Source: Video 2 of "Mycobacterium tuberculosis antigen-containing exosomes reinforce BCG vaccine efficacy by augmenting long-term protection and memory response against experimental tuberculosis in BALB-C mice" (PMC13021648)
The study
The authors immunise female BALB/c mice with BCG, with exosomes carrying Mycobacterium tuberculosis antigens, or with BCG followed by an exosome boost, then challenge them with aerosolised M. tuberculosis H37Rv and measure immune responses and bacterial load. Rv-Exo are exosomes from H37Rv-infected mouse alveolar macrophages.

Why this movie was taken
It shows cultured spleen cells from mice given BCG and boosted with Rv-Exo; a companion movie shows cells from unimmunised control mice. It is a single greyscale view with no fluorescent marker described, taken with a 20X lens on an EVOS M7000; 5 min of recording is compressed into about 30 s. No scale bar or clock is visible in the frames seen. Overlaid text, two drawn boxes and, early on, arrows marking a "T cell" and an "Infected cell" were added by the authors. The paper does not clearly state when or how the cells were infected, or how cell types were identified in the movie.

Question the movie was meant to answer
How do T cells and infected macrophages behave towards each other in this culture, and does the appearance of the cells change over time?

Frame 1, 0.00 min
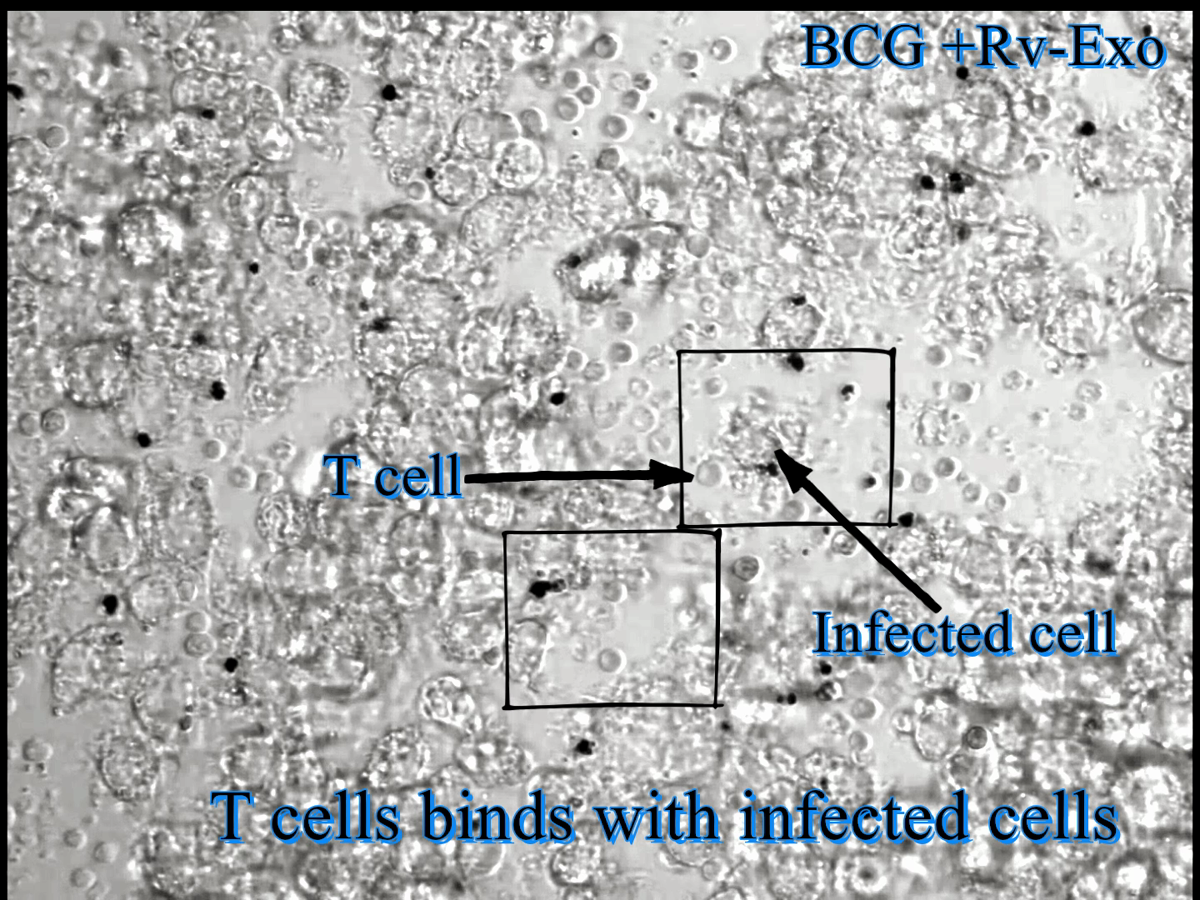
This culture brings together the two partners of cellular immunity to tuberculosis: macrophages, in which *M. tuberculosis* survives inside phagosomes, and T cells, which recognise its peptides on MHC molecules. In other work, a T cell crawls over such a cell, stops when its receptor engages, and forms a synapse. CD4 cells then release IFN-γ, which strengthens macrophage killing, while CD8 cells can deliver perforin and granzymes. BCG priming followed by an Rv-Exo boost should enlarge the pool of antigen-experienced T cells, so the movie asks whether such cells seek out and hold infected targets.

At the start, the culture is crowded with large, granular, often clumped cells, probably macrophages and other adherent splenocytes, their texture reflecting vesicles and possibly damage. Among them lie small, smooth, round cells about a third as wide, which fit resting lymphocytes, though residual red cells could look similar. In the upper box, the authors' "T cell" is rounded and lies close to the ragged, granular "infected cell", apparently without broad contact. It shows no clear leading edge or tail, so it is not obviously polarised for crawling. Neither bacteria nor T-cell identity can be verified without markers, and the caption's "binding" needs later frames: proximity alone could be chance settling.

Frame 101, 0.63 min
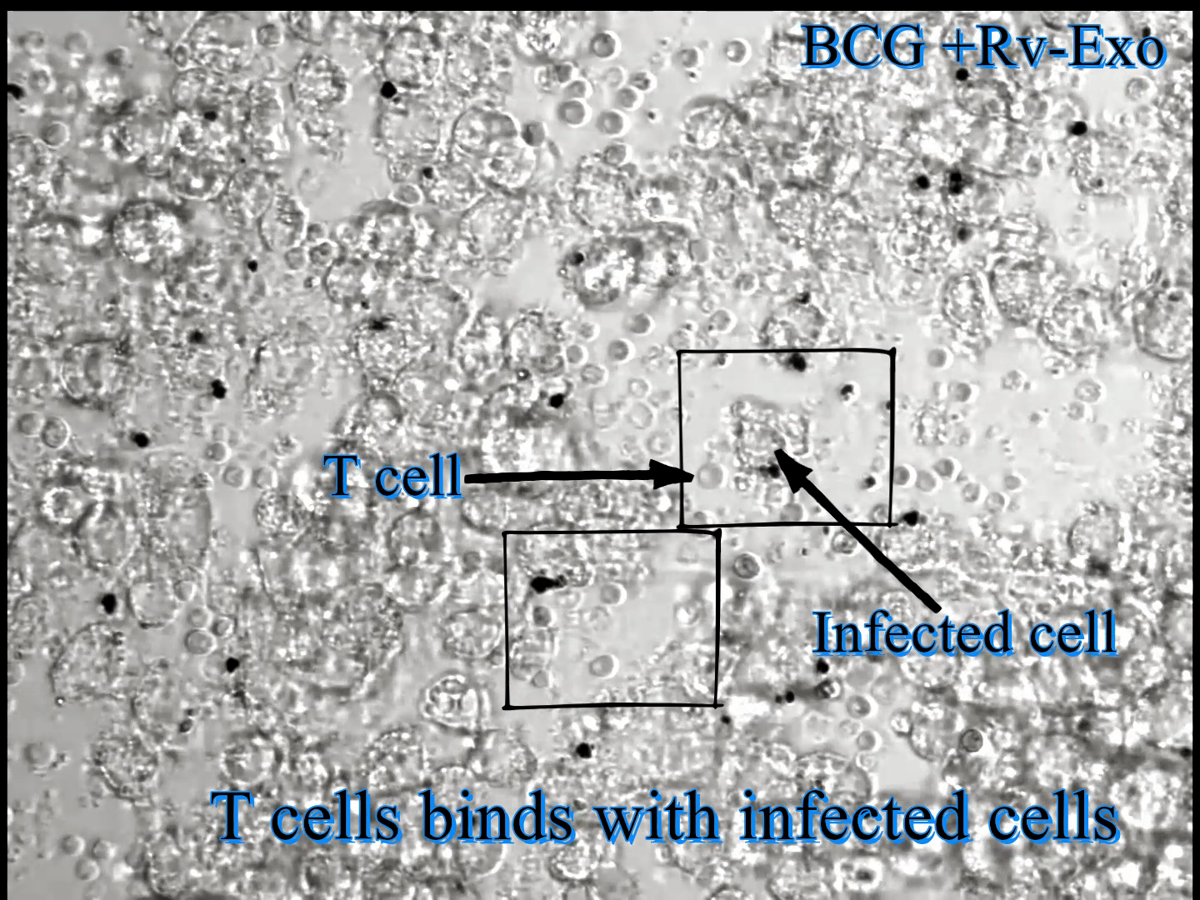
The marked T cell has not yet engaged its target. It stays round and almost in place beside the infected cell, with a gap still between them and no leading edge or flattened contact. In lymph nodes, T cells crawl at about 10 µm a minute or more (PMC4865483), so an active one could have moved about a cell diameter in this time, although a bare culture dish gives it less guidance. This cell is therefore probably resting, poorly stimulated or loosely settled, and nothing here shows receptor-triggered arrest.

A closer association appears in the lower box. From about 0.1 min a small, dark, round body sits directly against the lower edge of the large granular cell at the clump margin, and it stays there. It could be an adhering lymphocyte, a red cell or a bleb of the large cell, so contact is plausible but recognition is not shown.

The infected cell gradually draws its ragged edge into a more compact, angular outline, perhaps through cortical actomyosin contraction, although a focus shift could sharpen it too. In the neighbouring clumps, some cells become easier to tell apart as rounded bodies. Because untouched cells also change, T-cell attack is not needed to explain it.

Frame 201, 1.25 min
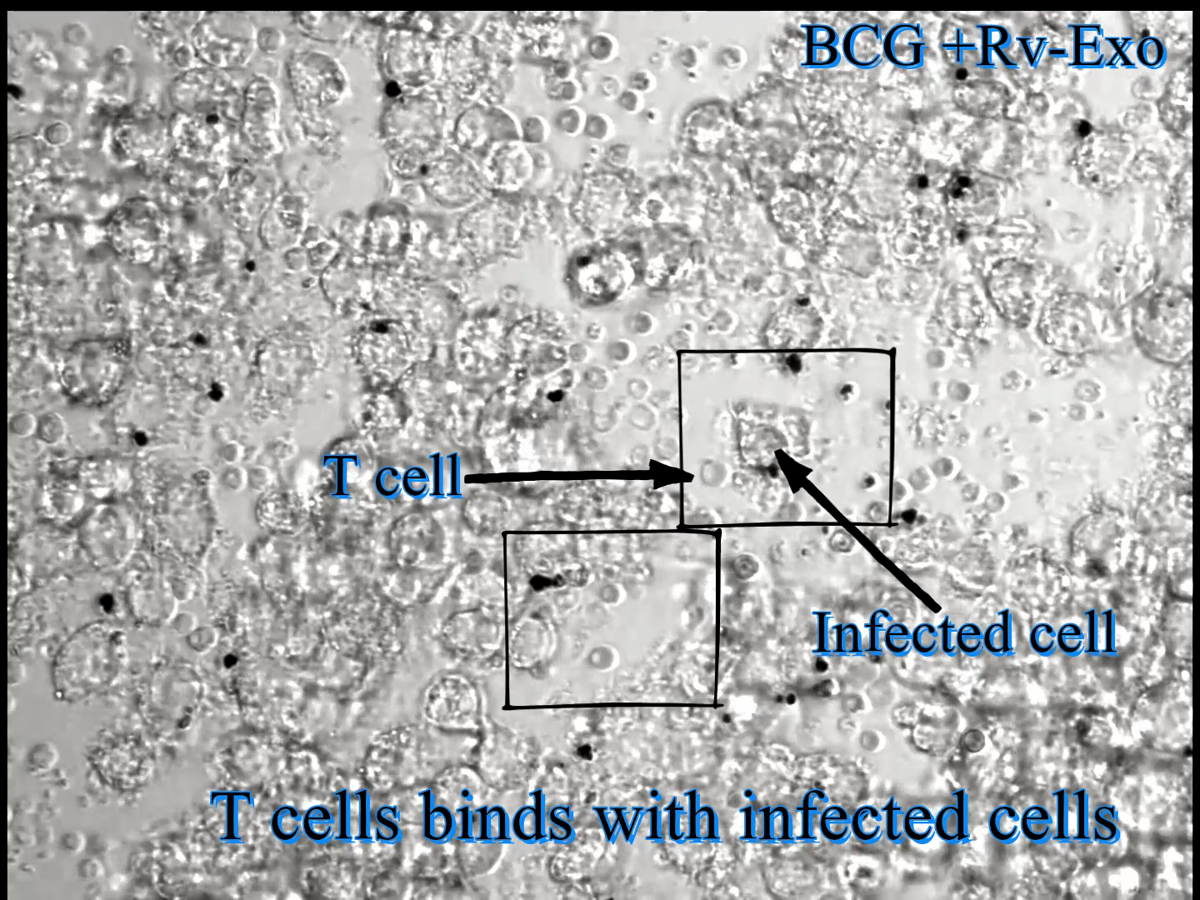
The granular cells keep rounding up and pulling apart, while the marked T cell still makes no synapse. It remains round and separated from the infected cell by a narrow gap, so after more than a minute "binding" remains the caption's claim. The infected cell continues to tighten into a compact, squarish body.

In the bright pair above the upper box, one partner becomes a sharply bounded sphere, set off from its neighbour. Cortical tension exceeding adhesion could produce this, as could a change in height. In the lower box, the large granular cell at the edge of the clump, present from the start, gradually loses its irregular side and becomes a smooth, pale-centred oval. It could be rounding under tension, swelling as injured cells do when they lose volume control, or settling into focus.

The small body on that cell's lower edge keeps its place as the larger cell rounds. This steady contact is the best candidate so far for a lymphocyte bound to a granular cell, although it neither flattens nor can be identified. The small round cell farther inside the box barely moves. Rounding across the clumps suggests a shared cause, such as culture stress or infection, rather than targeted killing.

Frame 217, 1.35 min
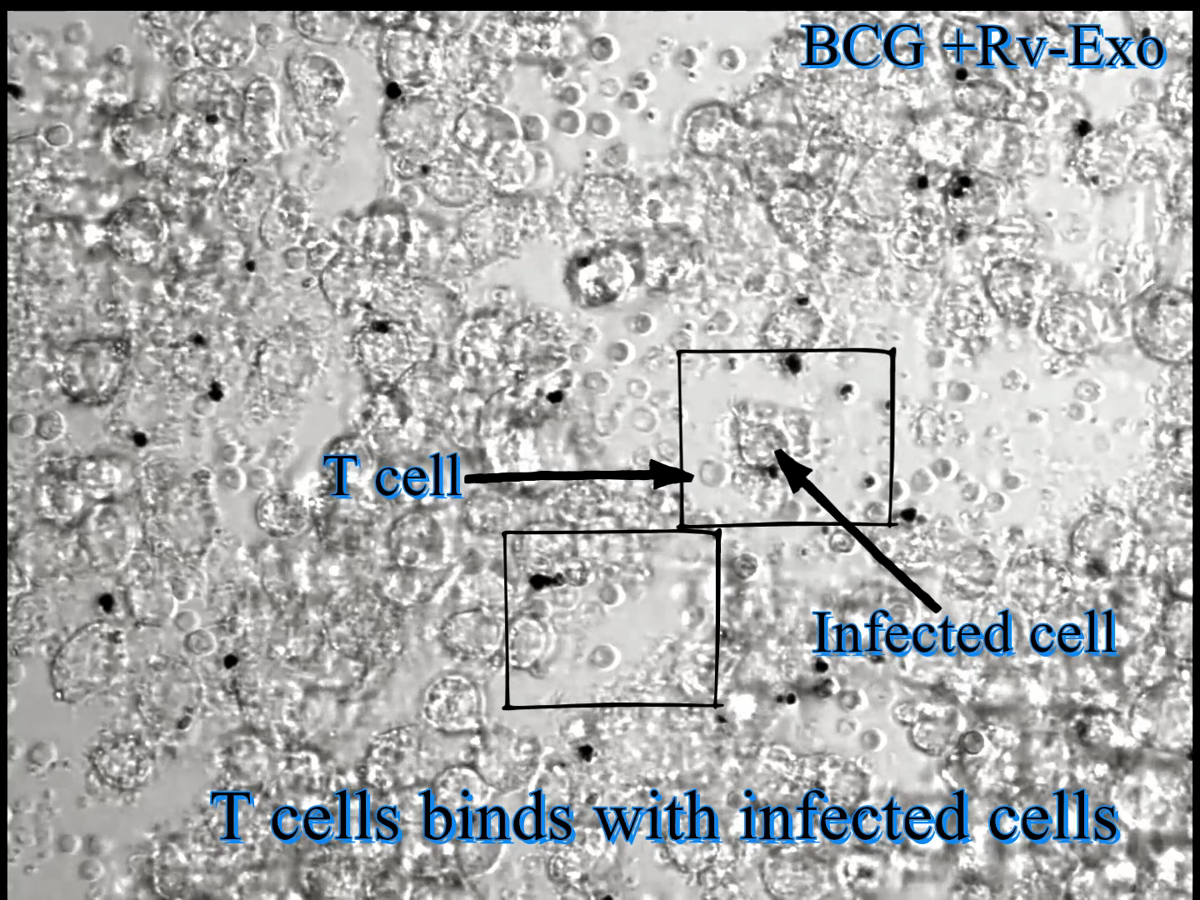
The culture is nearly steady over these six seconds, and the marked T cell still has no visible synapse. It remains round, with the narrow gap to the infected cell open. Even a crawling T cell would cover only about 1 µm in this time, so this brief stillness adds little by itself. It does extend more than a minute without visible approach or spreading against the target.

The infected cell keeps its angular, granular body, with no clear blebbing, swelling or collapse. In the lower box, the rounded granular cell keeps its smooth outline without obvious growth, which speaks against rapid swelling, though slow swelling remains possible. The small body stays against its lower edge. Some granular cells in the clumps to the left of the upper box have slightly clearer rims, which could reflect continued rounding or a small focus shift. Nothing here ties either change to T-cell contact.

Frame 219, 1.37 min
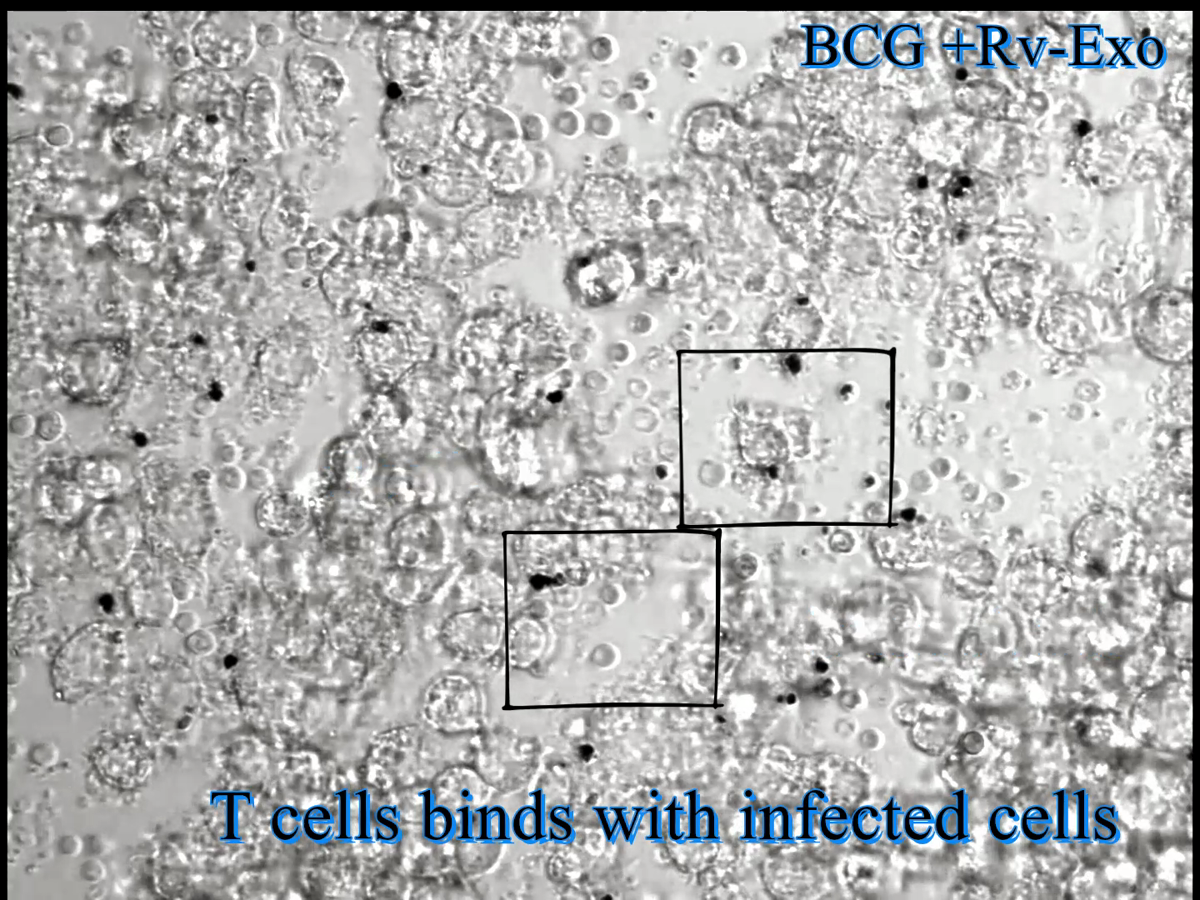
The cells did not visibly change in this interval of about one second, too short for crawling or synapse assembly to show. The marked T cell stays round and separate from its supposed target, and the small round cells in the lower box also hold their places.

With the authors' arrows gone, the infected cell can be read more completely. It has a rounded granular core, with a second granular lobe on the side away from the T cell and looser granular material below. The "compact, squarish body" of my earlier notes may therefore be a small cluster, or one cell with attached fragments, rather than a single contracting macrophage. Another pale, smooth, round body lies close to the lower granular material. It could be a second lymphocyte, but its proximity does not show adhesion, and the granularity alone cannot establish infection or killing.

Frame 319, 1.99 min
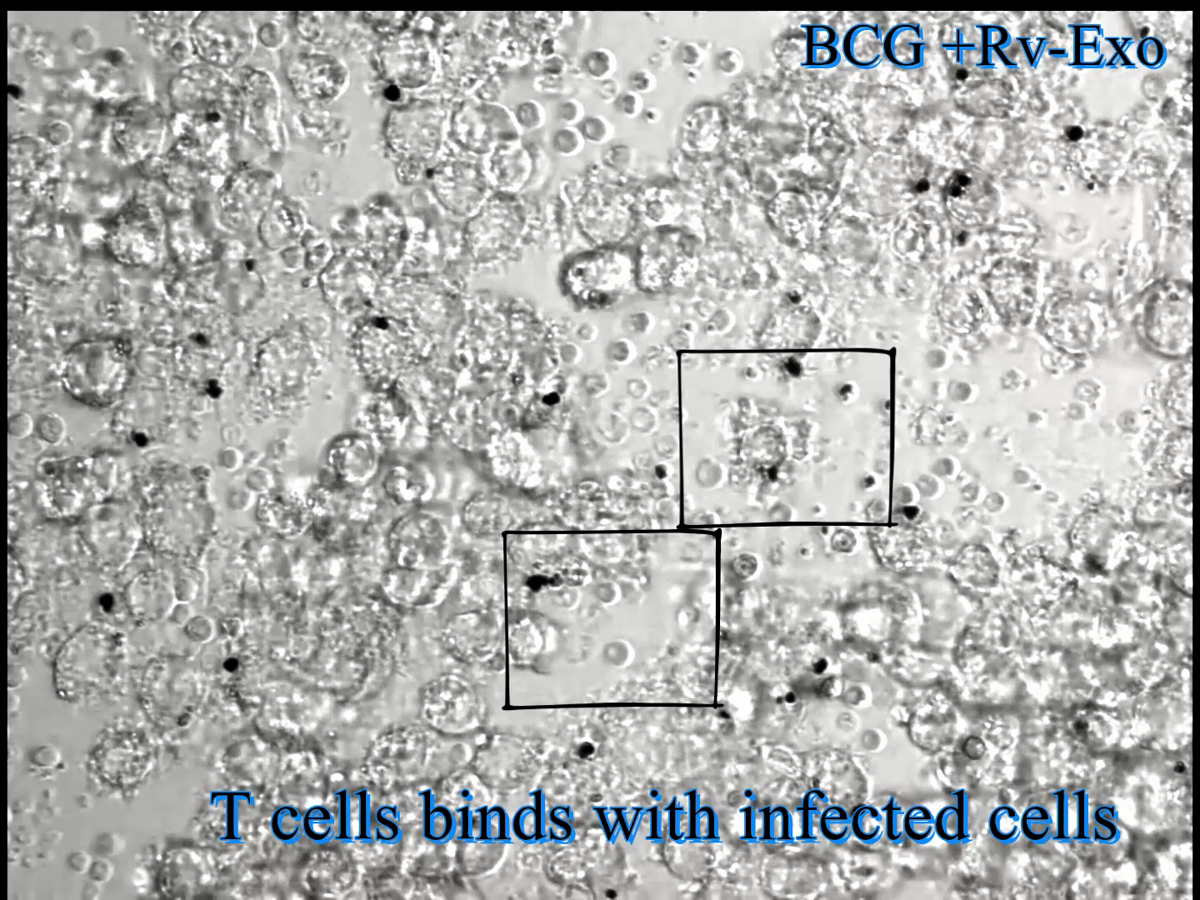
The large granular cells keep shifting and rounding unevenly, while the marked T cell stays round, nearly fixed and unspread, so there is still no visible synapse. The infected cell's rounded core now stands out among looser granular lobes, which favours a cell with attached fragments, or a small cluster, over steady contraction. Shedding debris or early injury could explain this, but the T cell makes no broad contact. The pale round cell at the cluster's lower flank slips about a third of its diameter farther beneath the granules, still round.

In the clump beside the upper box, one cell becomes a crisp, clear-centred sphere, perhaps a swollen cell or a large bleb. In the bright pair, the sharply bounded sphere lengthens again while a dark border forms between the partners. The "sphere" I ascribed to cortical tension was therefore not a lasting state, and height may have contributed.

In the lower box, a small lymphocyte-like cell shifts about half its diameter away from the large cell at the clump edge, while the small body on that cell's lower edge stays attached. The shifting cell remains round, so passive drift is likelier than polarised crawling.

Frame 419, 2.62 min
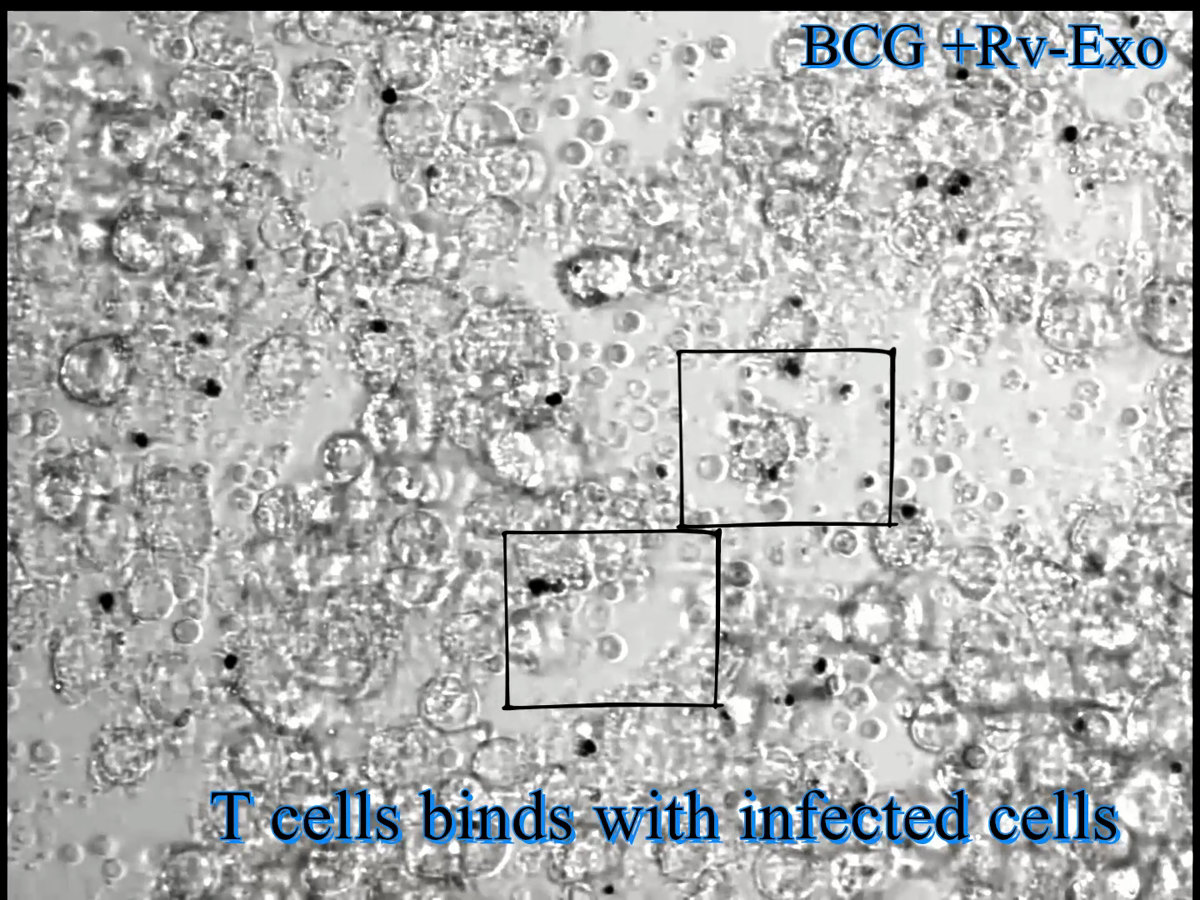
The marked T cell still shows no sign of engaging its target. It stays round and almost in place, with the gap to the infected cell open and no spreading or leading edge after more than two and a half minutes. The infected cell's distinct core becomes more irregular and merges again with the surrounding granules. That reversal argues against steady contraction or stepwise death, and fits membrane movement, loosely attached debris or a change in focal height.

The granular clumps are also remodelling without visible lymphocyte attack. To the left of the upper box, one large granular cell briefly shows a rounder outline, then flattens and loses it. Above the box, the bright cell keeps its dark border while its partner fades into granular material, perhaps by settling, losing tension or deteriorating.

In the lower box, the large cell at the clump edge becomes more broken in outline. The small cell beside it barely moves, so its earlier shift did not continue as directed migration. Injury is possible, but a viability marker would be needed to show it.

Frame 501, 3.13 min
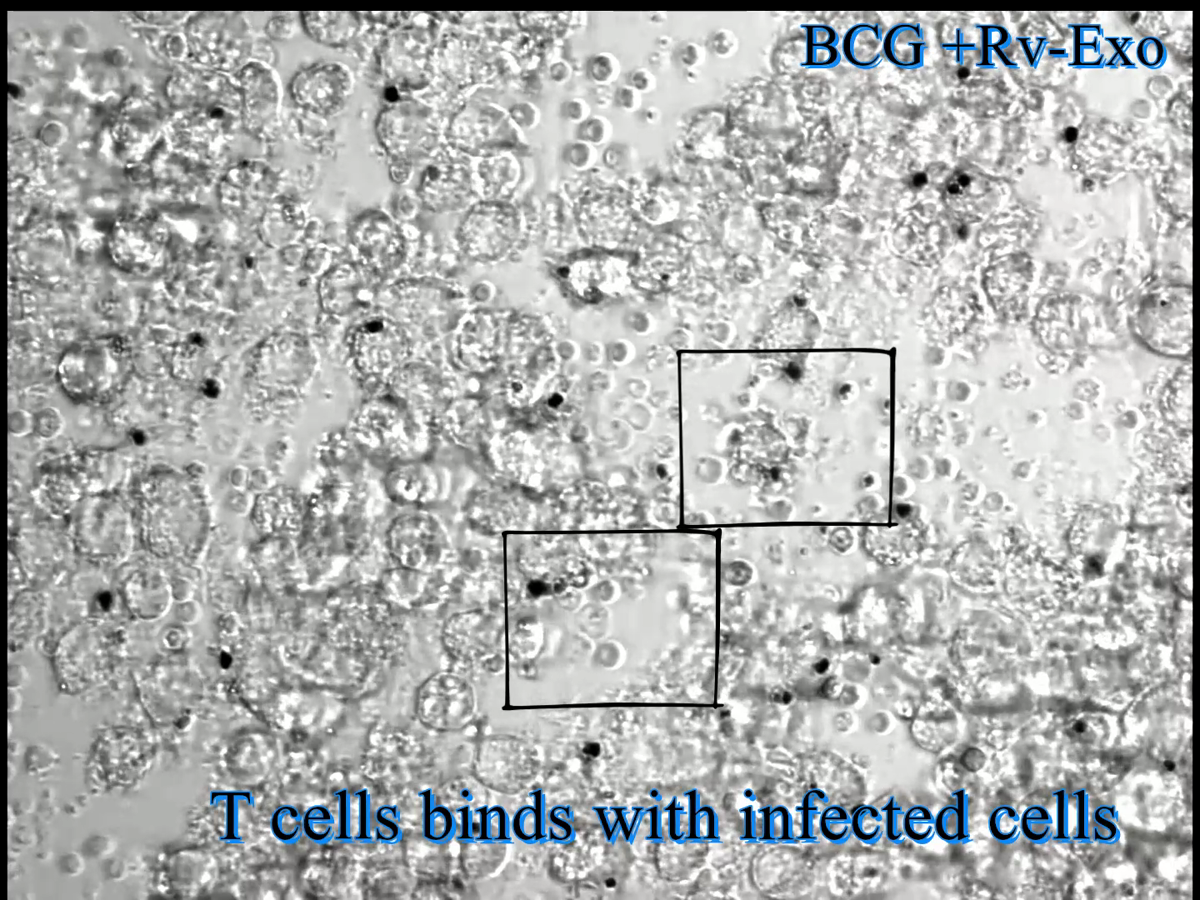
The clearest event so far is the sudden loss of a swollen-looking cell. In the clump to the left of the upper box, a clear-centred sphere with a smooth, dark rim holds its shape at first, then fades within about five seconds near 2.75 min. It leaves a smaller granular body on its outer side that was already visible before. A neighbouring round cell keeps its rim, so a general focus shift cannot explain this. Membrane failure of a swollen cell would look like this and would release its contents, but the sphere could equally be a bleb that burst or was withdrawn, or a cell that moved out of focus. A membrane-impermeant dye would be needed to call it lysis. No lymphocyte visibly spreads on it beforehand.

Just below the outer corner of the upper box, a large granular cell starts to spread or shift toward a small, round, double-contoured cell and narrows the space between them by about half the small cell's width. Here the larger cell, not the lymphocyte-like one, does the approaching.

The marked T cell remains round and nearly fixed beside its target, whose core looks rounder again, continuing the earlier fluctuation. In the lower box, the small body still sits on the lower edge of the large cell.

